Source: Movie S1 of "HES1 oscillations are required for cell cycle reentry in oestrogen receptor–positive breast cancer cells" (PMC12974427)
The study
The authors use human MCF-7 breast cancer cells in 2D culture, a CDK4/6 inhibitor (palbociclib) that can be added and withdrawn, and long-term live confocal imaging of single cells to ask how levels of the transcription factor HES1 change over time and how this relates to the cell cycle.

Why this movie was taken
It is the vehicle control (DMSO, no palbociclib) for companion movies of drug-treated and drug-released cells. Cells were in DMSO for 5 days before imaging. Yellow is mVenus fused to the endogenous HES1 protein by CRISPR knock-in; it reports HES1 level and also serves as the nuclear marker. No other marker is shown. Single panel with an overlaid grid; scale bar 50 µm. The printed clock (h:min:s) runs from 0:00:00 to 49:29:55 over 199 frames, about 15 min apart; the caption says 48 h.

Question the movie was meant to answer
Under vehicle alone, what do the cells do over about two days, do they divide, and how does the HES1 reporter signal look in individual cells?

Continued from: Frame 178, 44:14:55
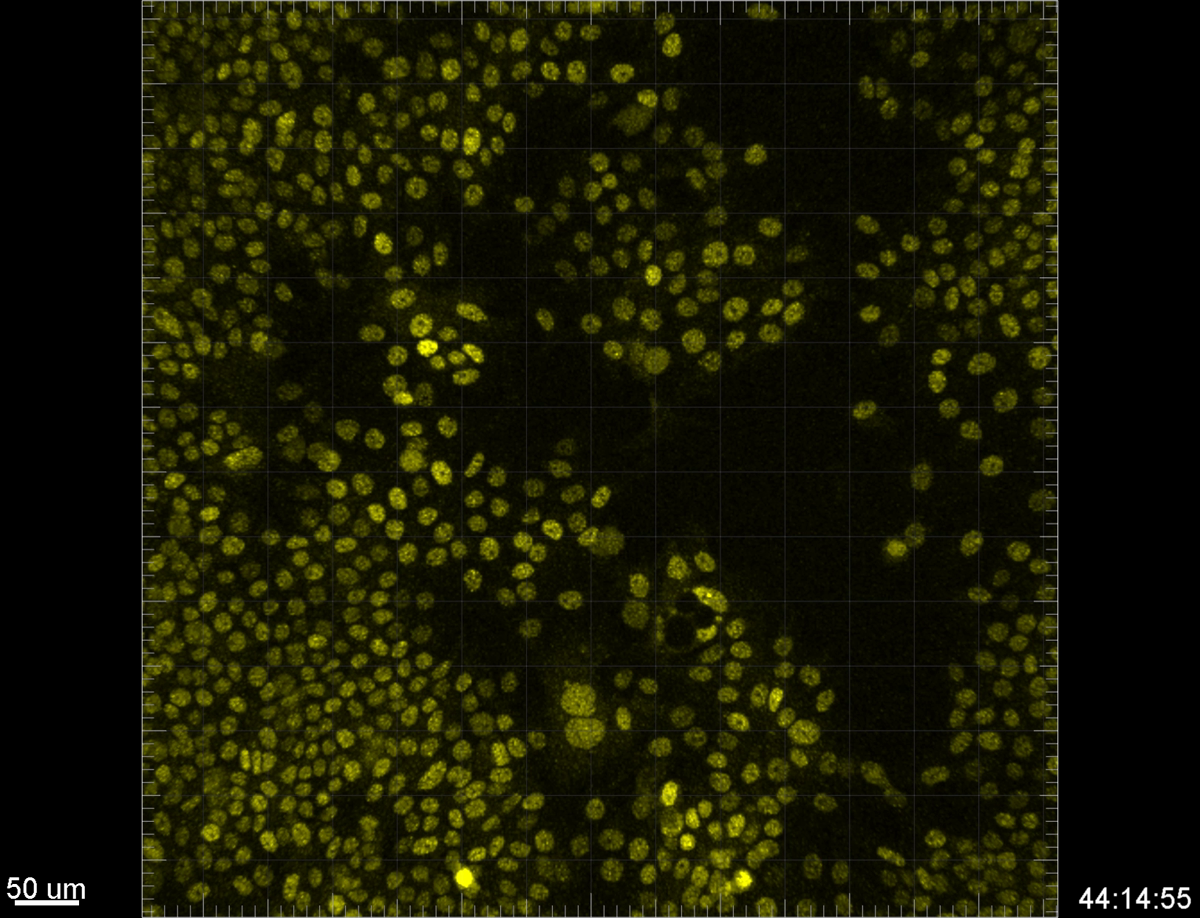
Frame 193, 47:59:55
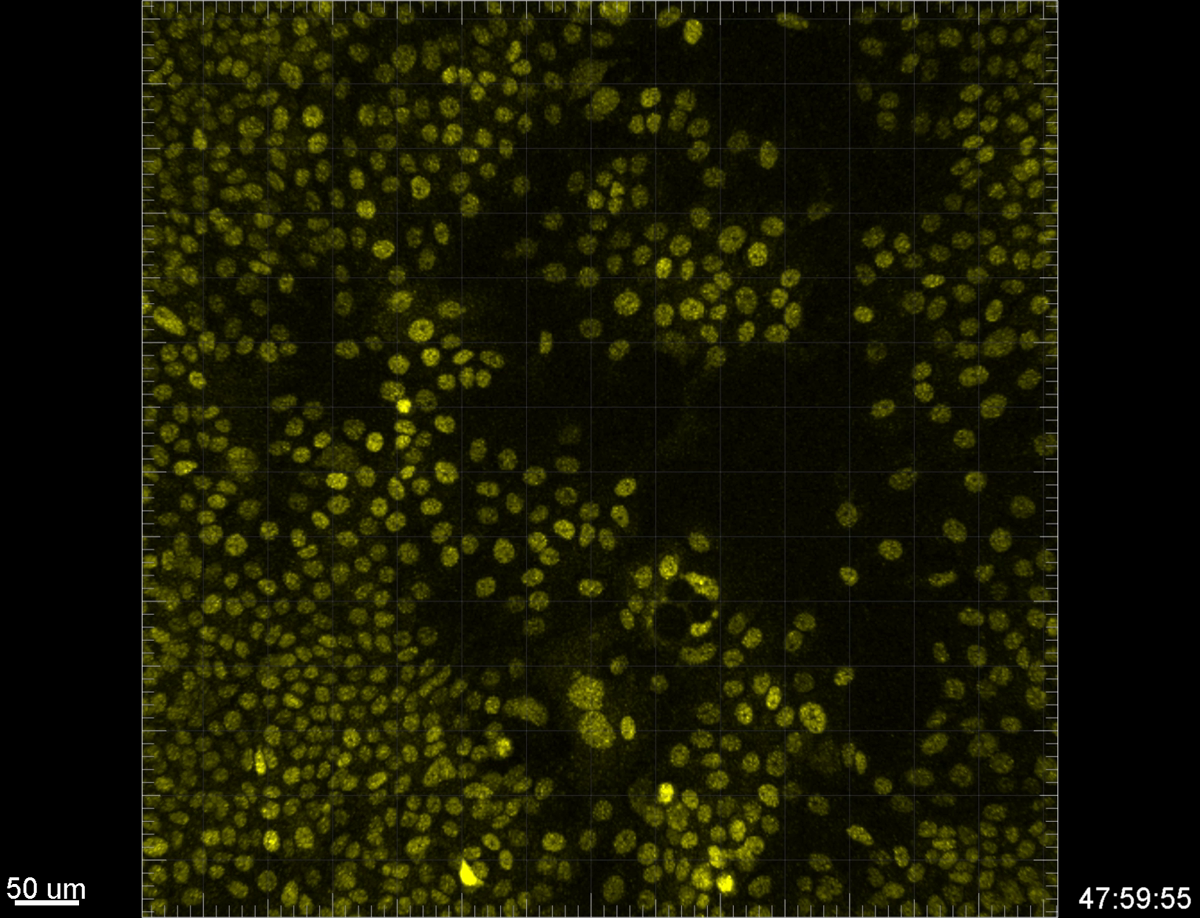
Under vehicle, the cells keep dividing, and two of the expected mitoses are complete. At the lower-left island's tip, the smooth, dim ball splits by 44:45 and gives small, compact nuclei by 45:30, so the HES1-bright cell that rounded at 43:00 did divide. Left of the cavity, the rounded cell splits at 45:00 and small nuclei follow by about 46:00. In the chain above that island, another cell loses its nuclear outline around 45:45 and two close nuclei follow by about 47:15. A nucleus at the island's upper edge has now lost its sharp outline, suggesting mitotic entry.

The cell that rounded at the central island's edge at 42:30 leaves mitosis only at about 47:00, apparently as one nucleus with roughly 1.6 times its neighbours' area and most of the original HES1. That suggests mitotic slippage, in which a cell returns to interphase without dividing (PMC4868679), though a second daughter could lie out of focus. A neighbour that rounded at 45:30 becomes two normally by 47:30.

Left of the right-hand island, the overlapping daughters separate by 46:00 and are equally bright by 46:45. The compact, saturated chain nucleus persists, which fits condensation better than HES1 synthesis. The paired giants remain undivided. The vacuolated cell keeps two clear cavities without collapse.

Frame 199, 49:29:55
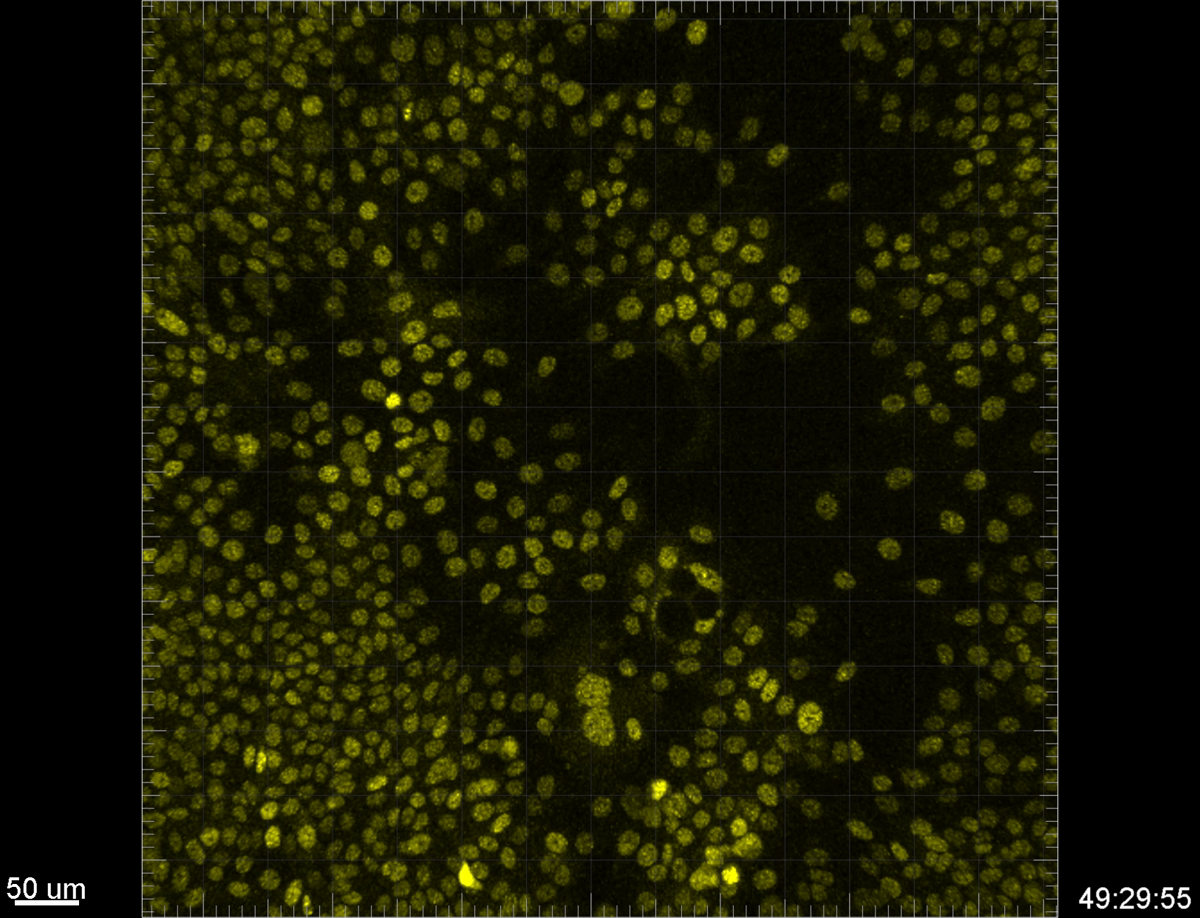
The vehicle-treated cells are still entering mitosis as the recording ends. In the chain left of the vacuolated cell, a sharp, HES1-bright nucleus at 48:00 becomes a broad, diffuse patch by 48:15 and rounds up over the next hour. This again fits envelope breakdown, since losing the outline within one frame would be fast for HES1 turnover alone. Its neighbour, already diffuse, becomes a smooth, round body without visible daughters: another mitotic cell. At the lower-left island's edge, a large, dim body is replaced by small nuclei by about 48:30.

The saturated chain nucleus stays compact for the full interval, favouring persistent condensation over transient mitosis. Two tiny bright dots appear in the upper-left island by 48:30 and persist, probably apoptotic fragments or debris. The giants remain paired, each about four times the typical nuclear area, and the vacuole has not collapsed again.

Over two days, DMSO cells divided asynchronously and nuclei in the field roughly tripled, with HES1 differing between neighbours and dispersing at mitosis. Whether it also oscillates within interphase would need single-cell tracking.

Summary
MCF-7 cells grow as epithelial islands and depend largely on oestrogen-driven cyclin D–CDK4/6 activity to enter S phase. In vehicle that drive is expected to be intact, and the cells behaved accordingly. Unsynchronised divisions appeared throughout, including solitary cells at about 2:30, 6:30 and 13:45 h and two neighbours at 25:30 and about 28:00 h. Nuclei in the field roughly tripled, from about 260 to 830, as islands expanded and gaps filled, though some cells may have entered from outside.

HES1 stayed mainly nuclear, at levels that differed between neighbours. At mitosis the sharp nucleus typically gave way within one 15-minute frame to a broad haze, then to a smooth, dim, rounded cell that split, often 45 to 75 minutes later but sometimes about two hours. In isolated cells the total signal changed by only about a tenth at the drop, so it was mostly dispersal at envelope breakdown. Daughter nuclei regained HES1 within about an hour, through re-import, compaction or new synthesis.

Some cells were atypical. A giant binucleate-like cell dispersed its HES1 at 13:00 and had large nuclei again from about 15:30. One vacuolated cell repeatedly filled and collapsed. One cell stayed rounded from 42:30 and re-formed apparently a single large nucleus. A few compact, saturated bodies suggest dying cells, but death was unconfirmed.

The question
The movie clearly shows that vehicle-treated cells divide and spread over two days: compare the crowding at 0:00, 22:45, 39:15 and 49:30, and the divisions at 25:30, 28:00 and 32:15. In the companion palbociclib movie, nuclei stayed near 130 throughout and were larger, as expected of arrested cells. Many single divisions here are inferred from HES1 alone.

It answers the HES1 part only partly. HES1 is nuclear, varies between neighbours and disperses sharply at mitosis. Several bright cells divided (26:30–28:00, 39:30–41:00, 42:15–43:45), so high HES1 shortly beforehand does not preclude mitosis. Median nuclear brightness fell by over a third in the first 14 h and then partly recovered. A smaller early dip in the palbociclib movie suggests that imaging contributes. Interphase oscillation, its period and its link to G1 or S phase cannot be judged without tracked, focus- and bleach-corrected intensities.

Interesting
1. The vacuolated cell's nucleus was stretched and recoiled at about 2:30–3, 23 and 38 h, and cavities were refilling at the end. This could mean periodic vacuole discharge, with nuclear damage from strain. I am confident of the repeated collapse, less so of the mechanism. Membrane and lysosome dyes, a fluid tracer and lamin and DNA-damage markers would test it.

2. Division sometimes seems to fail. Giant nuclei re-formed after the 13:00 mitosis, and two ended paired in a shared HES1 haze, each about four times the usual nuclear area, without dividing again. Another cell took over four hours to leave mitosis with apparently one large nucleus, as in mitotic slippage. Failed cytokinesis or slippage followed by p53–p21 arrest is possible. I am fairly confident of the long undivided interval and the delay, but an unseen daughter, lineage and arrest are uncertain. Membrane, DNA and FUCCI markers, then p21 staining, would test this.

3. Some apparent sisters differed in HES1 by 1.6- to 1.9-fold and then partly converged (27:30–29:30, 31:15–34:15). Unequal inheritance, or staggered re-import or synthesis, could produce this, but focus and compaction could too. My confidence is low. Z-stacks with a histone marker and a constitutive nuclear reporter would separate these, and blocking translation after mitosis would test new synthesis.

